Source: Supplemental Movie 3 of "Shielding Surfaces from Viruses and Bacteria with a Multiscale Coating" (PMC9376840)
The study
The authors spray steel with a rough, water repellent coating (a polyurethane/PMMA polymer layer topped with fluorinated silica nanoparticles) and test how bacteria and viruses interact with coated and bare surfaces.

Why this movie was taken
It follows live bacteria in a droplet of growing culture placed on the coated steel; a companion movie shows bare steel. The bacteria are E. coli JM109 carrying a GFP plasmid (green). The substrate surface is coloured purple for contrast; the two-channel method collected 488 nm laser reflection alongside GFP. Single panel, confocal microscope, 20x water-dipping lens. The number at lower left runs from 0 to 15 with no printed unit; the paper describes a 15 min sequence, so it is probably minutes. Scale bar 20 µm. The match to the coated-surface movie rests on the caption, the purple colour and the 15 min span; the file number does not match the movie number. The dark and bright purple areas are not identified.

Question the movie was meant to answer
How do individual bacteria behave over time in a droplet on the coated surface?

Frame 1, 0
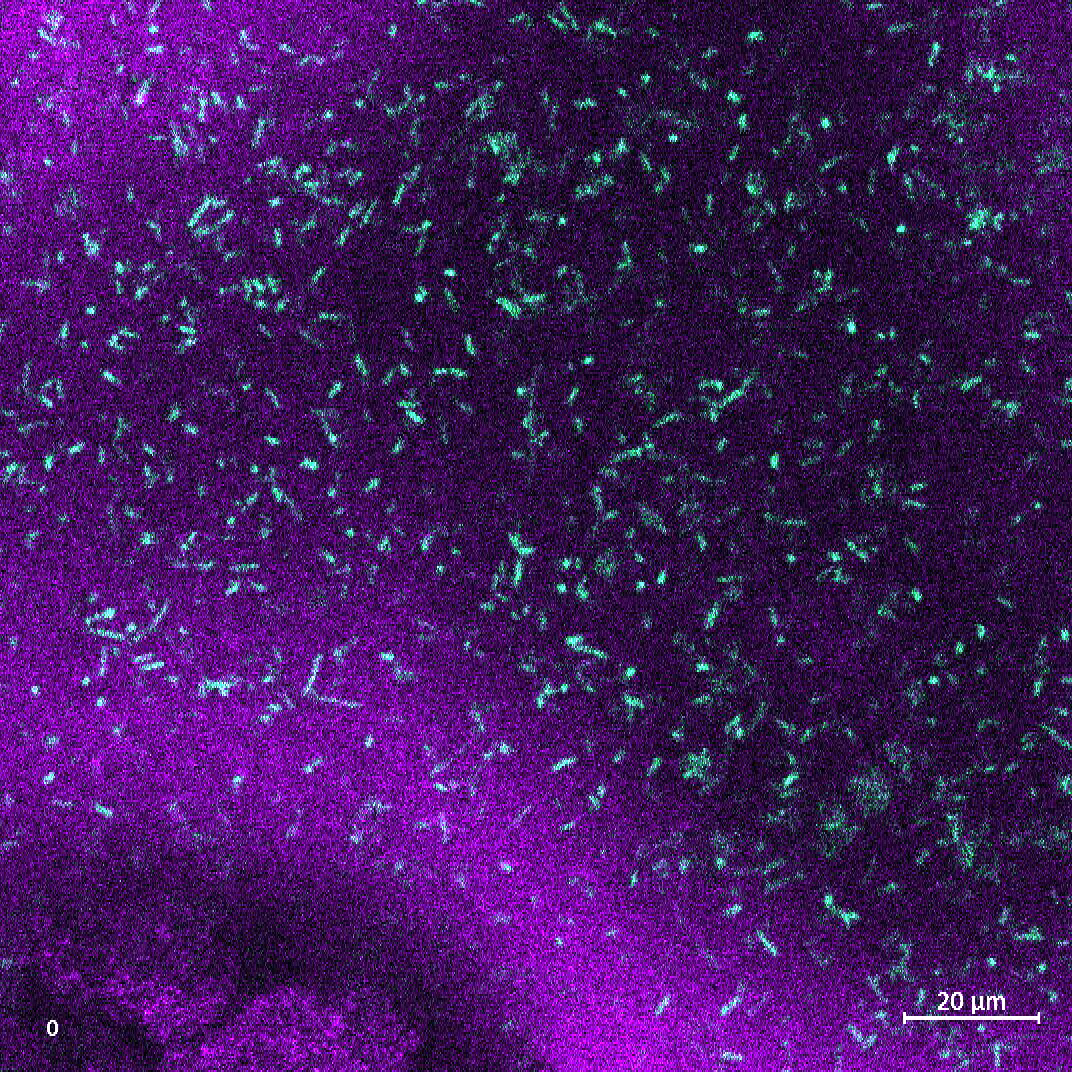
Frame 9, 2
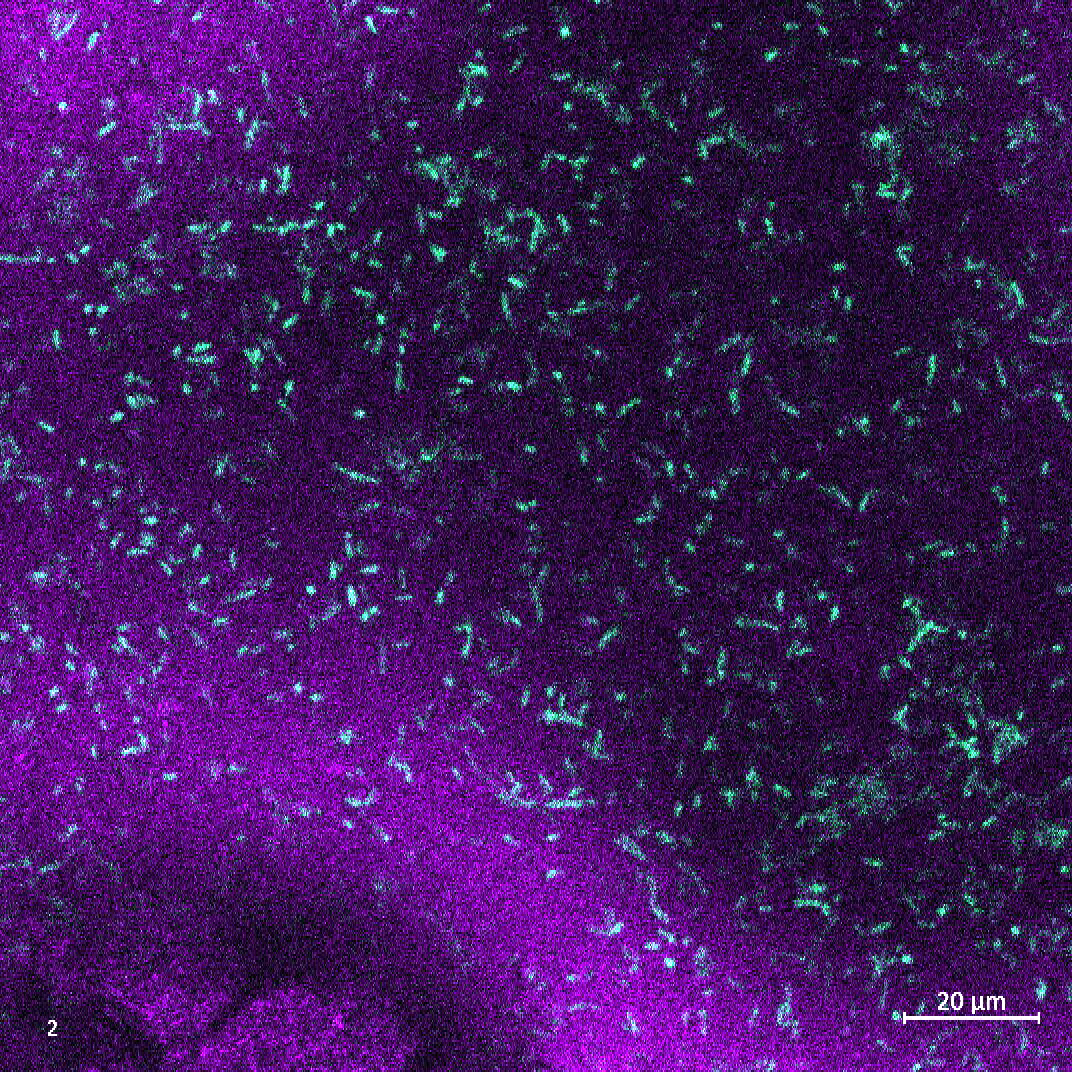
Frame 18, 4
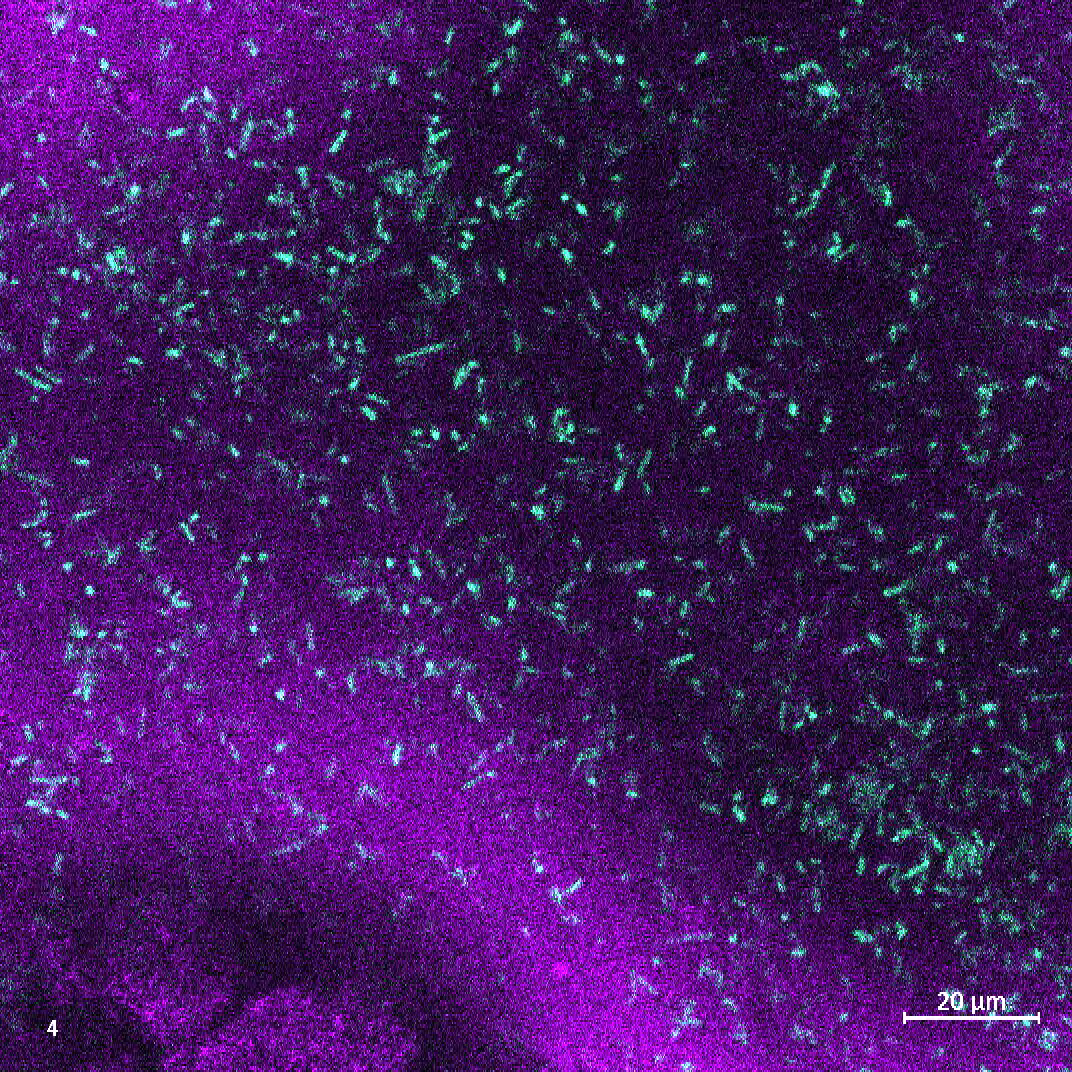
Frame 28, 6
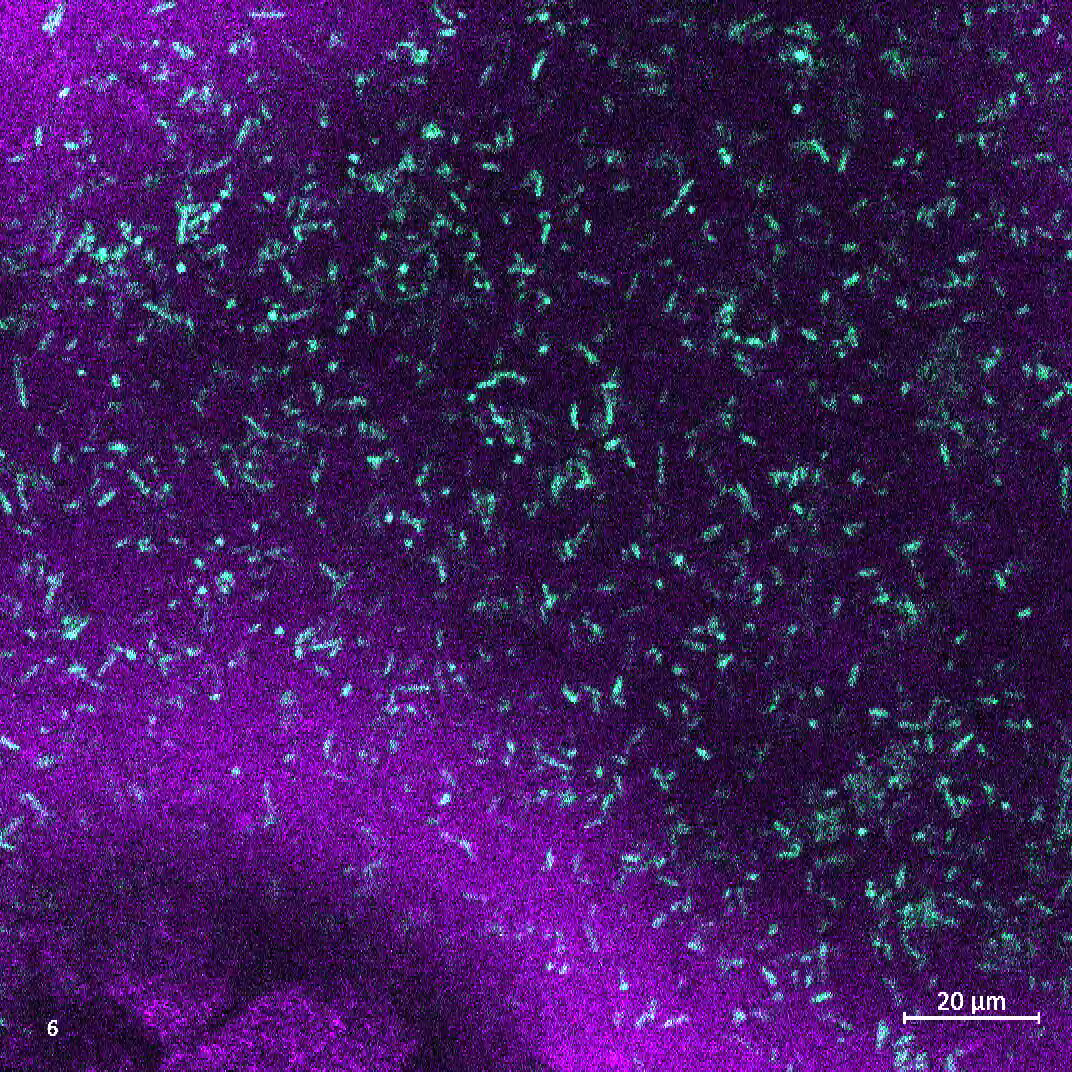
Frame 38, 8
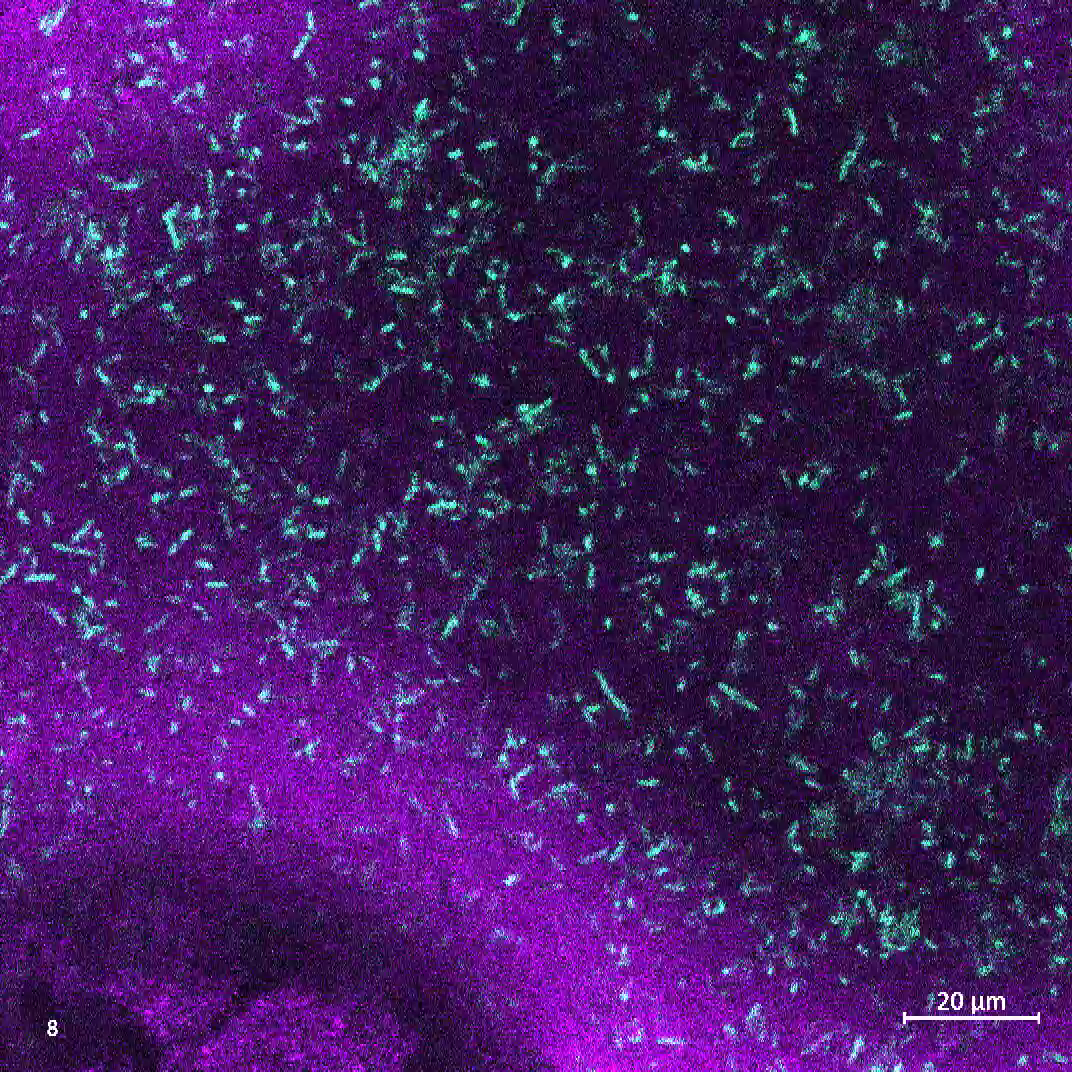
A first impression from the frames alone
Retention differs by site, so the mobile majority may simply be cells that are not at the surface. Seen: in the far bright corner about 15-20% of GFP objects keep their place between images, against 4-7% elsewhere, where chance gives 3-5%. One corner rod persists for most or all of the movie. Inference: strong reflection may mark where the focal plane meets the coating, with the dark centre lying in liquid above a valley. Low attachment would then partly reflect where the plane lies. Alternatively, particular patches of coating have lost repellency. The band also reflects strongly but holds few cells, so height alone may not explain it. The two readings have opposite meanings for how well the coating works.

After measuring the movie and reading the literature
A few bacteria stay put on repellent coating
In one movie of a water-repellent coating where the authors reported no motionless bacteria, 18 small spots kept bacteria for at least half of the images, seven of them in one corner, while nearly all other bacteria moved on.

Do bacteria on a water-repellent coating fail to stick, or does the movie mostly show cells swimming off the surface? The first reader saw more fixed cells in a bright corner and suspected the second. The decisive test, each cell's distance from the coating, cannot be run: there is one plane and one field.

The retained cells are real. The movie holds 30 images about 30 s apart, without drift. Eighteen sites hold a bacterium-sized object in at least 14 of 28 images; randomly shifted images give none. Seven lie in the corner (1,033 um2), three in the strip beside it, one in the band (3,611 um2) and none in the dark centre (10,699 um2). Seven more lie elsewhere, some in dim areas. The corner rod wobbles in place in 22 of 28 images and gathers neighbours.

Most cells nevertheless leave. After two minutes 179 of 1,051 corner objects are matched (80 by chance), 414 of 3,534 in the band (263) and 908 of 10,716 in the centre (867). Corrected for chance that is 10%, 5% and zero; bare steel gives 51%. The corner's two-minute lead over the band is not firm by this measure: its interval includes zero, and three small blocks supply 57% of the surplus. The regions were also drawn after the fact.

What are the bright and dark areas? From the lower-left pit outwards cell density rises from zero to a plateau, with peak reflection along the rise. Side views of other fields show a bright curved meniscus with cells on top. I infer that the plane cuts this meniscus, with liquid in the centre and air in the pit. Then central mobility says little about adhesion, as the reader argued; Fig 5d, where liquid above a defect gives speeds as high as intact coating, points the same way. But band cells, nearest the presumed boundary, also mostly move, which fits the authors' account of cells floating on air. E. coli is known to swim fast at an air-liquid interface (PMC5822344).

The paper says no cells lacking motion could be identified here, and Fig 3g-j marks none. The pixels contradict that absolute statement for this field, not the contrast with steel. The nearest opened work outside the source, PMC12508712, describes cell retention at solid contact points of air-trapping surfaces, so the idea is not new. Left as new are the few minute-scale sites. Pinned contact points, lost repellency and clumps remain untested.

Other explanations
1. Pinned contact points or local loss of repellency at the retained sites (about 40%; compatible with the meniscus account). For: fixed sites, one rod wobbling about a point, cells joining it; clustering in the corner. Against: no solid texture resolved there, no z data. Untested.

2. Clumps or rafts at the air-water interface (about 25%). For: a fuzzy patch of about 9 um; rafts are known in E. coli (PMC5822344). Against: those rafts move about 2.3 um/s; these stay within about 0.8 um.

3. All mobile cells are off the surface, so the movie says nothing about the coating (about 15%). For: dark field, 0 sites. Against: band cells near the presumed boundary also move.

4. Compression or density artefact for the sites (about 5%). Lag-1 excess in the dark field rises from 0.030 to 0.057 in the late, smoother half, but lag 4 stays near zero there and shifted nulls give no site at the >=14 cut.

5. Corner-over-band is small-number or post-hoc (about 20%). Against: 7 of 8 sites. For: 2-min excess difference CI includes zero; regions drawn after the observation.

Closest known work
Nearest: PMC9376840 (source, opened): same movie; floating mobile cells, surface-bound cells on steel or in a defect; says none lack motion on intact coating. New here: the 18 retained sites, their uneven placing, and retention near the presumed meniscus.

PMC12508712 (opened passages): plastron repels human A549 cells; cites cells adhering only to hydrophilic pillar tops. Same idea of retention at solid contact; differs in cell type, hours scale, regular pillars.

PMC5822344 (opened passages): E. coli at an air-liquid interface; singles 12.4 um/s, rafts 2.3 um/s. Same organism and kind of interface; no coating, no fixed cells.

Search openings only, not opened: PMC5491521 (tethered bacteria with confined motion on glass); PMC12442700 (surface residence of swimmers).

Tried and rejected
Pixel overlap: same ranking but chance 24-35%, replaced by object matching. Reflection as sole predictor: weak. 'Band holds few cells': true only on its pit side; at r=50-62 um density (46-47) equals the field. Slow layer on the band's inner rim (lag-1 excess 0.20): rejected, 73% from three blocks, and 0.04 with CI touching zero at lag 4. Speeds: dark-field nearest-neighbour steps (2.10 um) are close to the shifted null (2.27 um), so cells there cannot be linked reliably at 30 s; the authors' TrackMate settings were not rerun, and their 9.66 um/min (about 4.8 um per step) is not equal to my null. Depth test: impossible from one plane.

